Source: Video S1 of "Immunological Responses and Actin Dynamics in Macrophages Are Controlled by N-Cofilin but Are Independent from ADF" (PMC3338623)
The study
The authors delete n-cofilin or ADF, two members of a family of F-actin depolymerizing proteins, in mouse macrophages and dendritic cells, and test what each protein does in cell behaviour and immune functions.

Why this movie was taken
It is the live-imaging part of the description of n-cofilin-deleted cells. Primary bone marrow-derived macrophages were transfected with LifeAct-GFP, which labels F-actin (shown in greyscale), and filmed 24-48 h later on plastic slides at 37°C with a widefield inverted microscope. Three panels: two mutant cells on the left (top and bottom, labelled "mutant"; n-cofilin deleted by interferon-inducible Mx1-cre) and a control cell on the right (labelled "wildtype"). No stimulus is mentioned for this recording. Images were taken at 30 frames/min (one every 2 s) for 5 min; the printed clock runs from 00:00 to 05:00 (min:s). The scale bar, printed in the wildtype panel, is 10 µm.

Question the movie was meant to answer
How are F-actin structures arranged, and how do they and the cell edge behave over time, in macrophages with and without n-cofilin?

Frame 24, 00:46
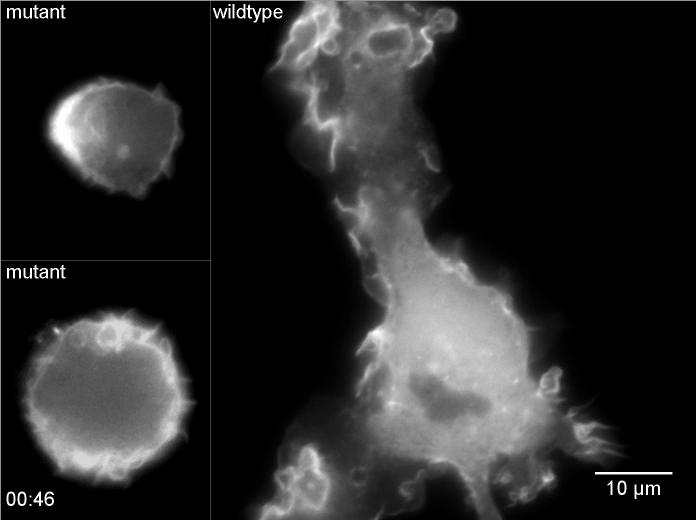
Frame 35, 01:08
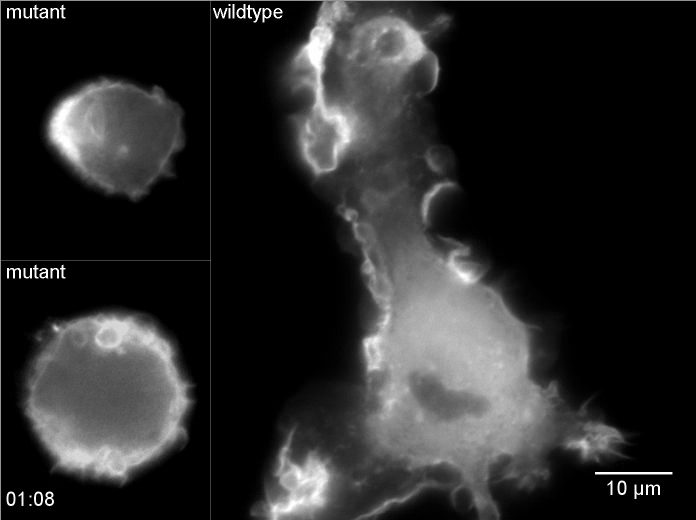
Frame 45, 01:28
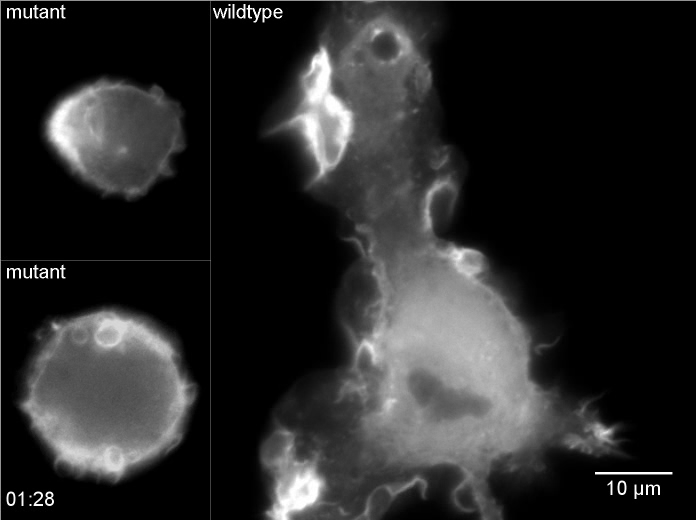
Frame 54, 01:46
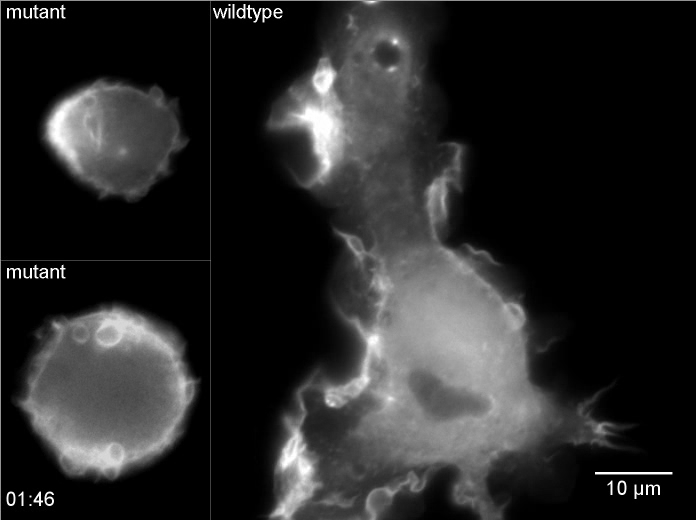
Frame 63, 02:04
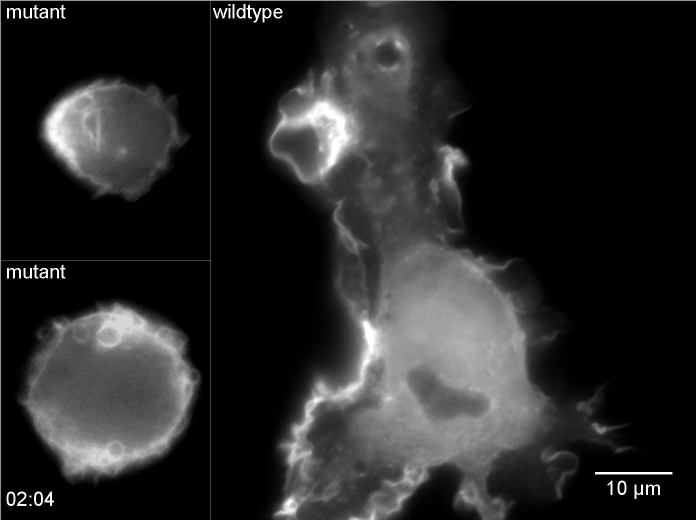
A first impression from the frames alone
One small ring outlives nearly every comparable structure while neighbouring rings come and go. Seen: inward folds resolve into a bright ring that keeps its width and place for over four minutes, weakening on one side only late. Its partner fades and faintly returns, and a ring on the opposite rim forms and disappears. Inference: disassembly is selective rather than globally blocked. The ring may be a vacuole that cannot shed its coat, a stalled cup neck, or a podosome-like ventral ring. Local ageing of filaments that need n-cofilin for clearance would fit, as would a ring kept up by continuous turnover.

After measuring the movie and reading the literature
One long-lasting actin ring in a cofilin-deficient macrophage
In one macrophage lacking n-cofilin, one 3-micrometre actin ring at the cell edge lasts over four minutes, but two of the four rings followed in the mutant cells fade in about one to two minutes, close to the two rings followed in the control cell, so the cause is untested.

The first reader saw a bright actin ring in the rounder n-cofilin-deleted cell and proposed selective failure to disassemble actin. The ring is real; the proposal is not established. The tests it needs (fluid dye, depth, bleaching, re-expression, round control cells) cannot be run here.

What is seen. The ring, about 3 um wide, resolves out of rim folds by frame 22 and is still there at the last frame, at least 258 s later. Its width shrinks slightly and it moves about 1 um. It dims with the cell and its margin is narrow late, but it stays a closed ring where same-size circles elsewhere in the rim do not.

How unusual is it? Of four mutant rings followed in two cells, one is bright and continuous for over four minutes. Its partner is faint from early on, suddenly brightens by a fifth in six seconds with no change of focus, then fades, leaving a faint outline. A ring on the opposite rim is closed for about 56 s and traceable for about 100 s; a small ring in the upper mutant lasts about 44 s. In the control cell, a vacuole carries a strong coat for about 55 s, then persists as a bare dark hole, and an edge ring lasts about 75 s. So 1 of 4 mutant and 0 of 2 control rings are very long, while 2 of 4 mutant rings are near the control range. An actin triangle in the other mutant is also long-lived.

Best reading. The ring is probably actin around a fluid-filled vacuole or an unfinished cup, at the long end of a broad spread of lifetimes. Both mutant cells remodel slowly in general, which makes a contribution from n-cofilin loss plausible, about 45%, but six rings in three cells cannot show it. Against a sealed vacuole, the mutant lumen is brighter than cytosol and no bare hole was seen after mutant rings faded. The partner's re-lighting shows new assembly or recruitment can occur, so persistence need not mean old filaments.

The paper reports slow F-actin turnover and prints these frames in Fig S1D with the ring unmentioned. Fig 5H shows mutants keeping F-actin at bead contacts that controls clear. Uptake and antigen processing are not reduced, against a severe defect. The nearest opened paper is on Phafin2-null cells, whose macropinosomes retain their coat. What remains new is one untimed-before, unexplained example.

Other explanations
1. Unsealed cup or stalled neck seen end-on, about 25%. For: joined to the bright upper-right rim until about frame 130; no dark lumen. Against: closed outline, slight inward movement.
2. Coat kept up by continuing or repeated polymerisation, about 35% as the reason for persistence (overlaps others). For: partner brightens 19% in 6 s without focus change. Against: main ring declines smoothly with no pulses. Needs photobleaching.
3. Ordinary variation between rings, no n-cofilin effect on ring life, about 35%. For: 2 of 4 mutant rings are short; one control cell. Against: 0 of 2 control rings last >4 min; mutants slower overall.
4. Round, thick, crowded cell traps the vacuole, about 20%, overlaps. Untestable: no round control cell.
5. LifeAct level differs between cells; LifeAct can alter actin (PMC6397297, PMC7717565, abstracts only), about 10%.
6. Podosome-like or ventral ring, about 7%. For: no z data. Against: arises from rim folds, no dense core.
7. Imaging artefact, <3%: no repeated frames, no focus jump at 70-73, null circles not closed.
First reader's 'selective rather than globally blocked': not blocked is supported (rings do fade in both mutant cells); selective is untested.

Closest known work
Nearest opened: PMC8590015. In RPE1 cells new macropinosomes carry a transient LifeAct/FilaminA coat that is removed as they are squeezed inward; Phafin2-null macropinosomes retain FilaminA until they collapse. Same: coated vacuole held near the edge (if ours is a vacuole). Differs: gene, cell type, membrane and fluid markers there, no collapse here. Left as new: a single unexplained example in an n-cofilin-null macrophage.
PMC7744523 (opened): Syk-KO HL60 phagosomes rebuild F-actin; jasplakinolide retains it. Similar persistence and re-lighting; particle phagosomes, longer times, cofilin level unchanged.
PMC4179697 (opened): review linking PI(3,4,5)P3 to actin depolymerisation through ADF/cofilin in macropinocytic cups; predicts but does not show this.
PMC2572843 and PMC8047894 (abstracts only): cofilin needed for rapid patch and cable turnover in yeast; UNC-60A/cofilin disassembles endosomal actin in C. elegans.
PMC3338623 (source, opened): slow F-actin turnover generally.

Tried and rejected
Template correlation for ring life: backgrounds of vanished rings still gave 0.6-0.8, not discriminating. Fixed-box correlation of single rings fails through drift: the main-ring box gave only 0.10 at 120 s, lower than the whole cell, although the tracked ring persists; not used. Control vacuole auto-tracking jumped near frame 73; replaced by hand-placed centres whose wall values include some nearby ruffle actin. Opposite-rim tracker drifts after about frame 68-100 and the upper-mutant sector margin is small (2.3-4.6), so those ends are judged by eye with the metric. Control edge-ring margin falls to 3.2 and rises again to 11.9 while it distorts, so its end is also by eye. Ring tracker unreliable before frame 12. Focus change as cause of partner re-lighting rejected. My earlier wording that mutant vacuoles become bare was withdrawn: no bare hole was seen.

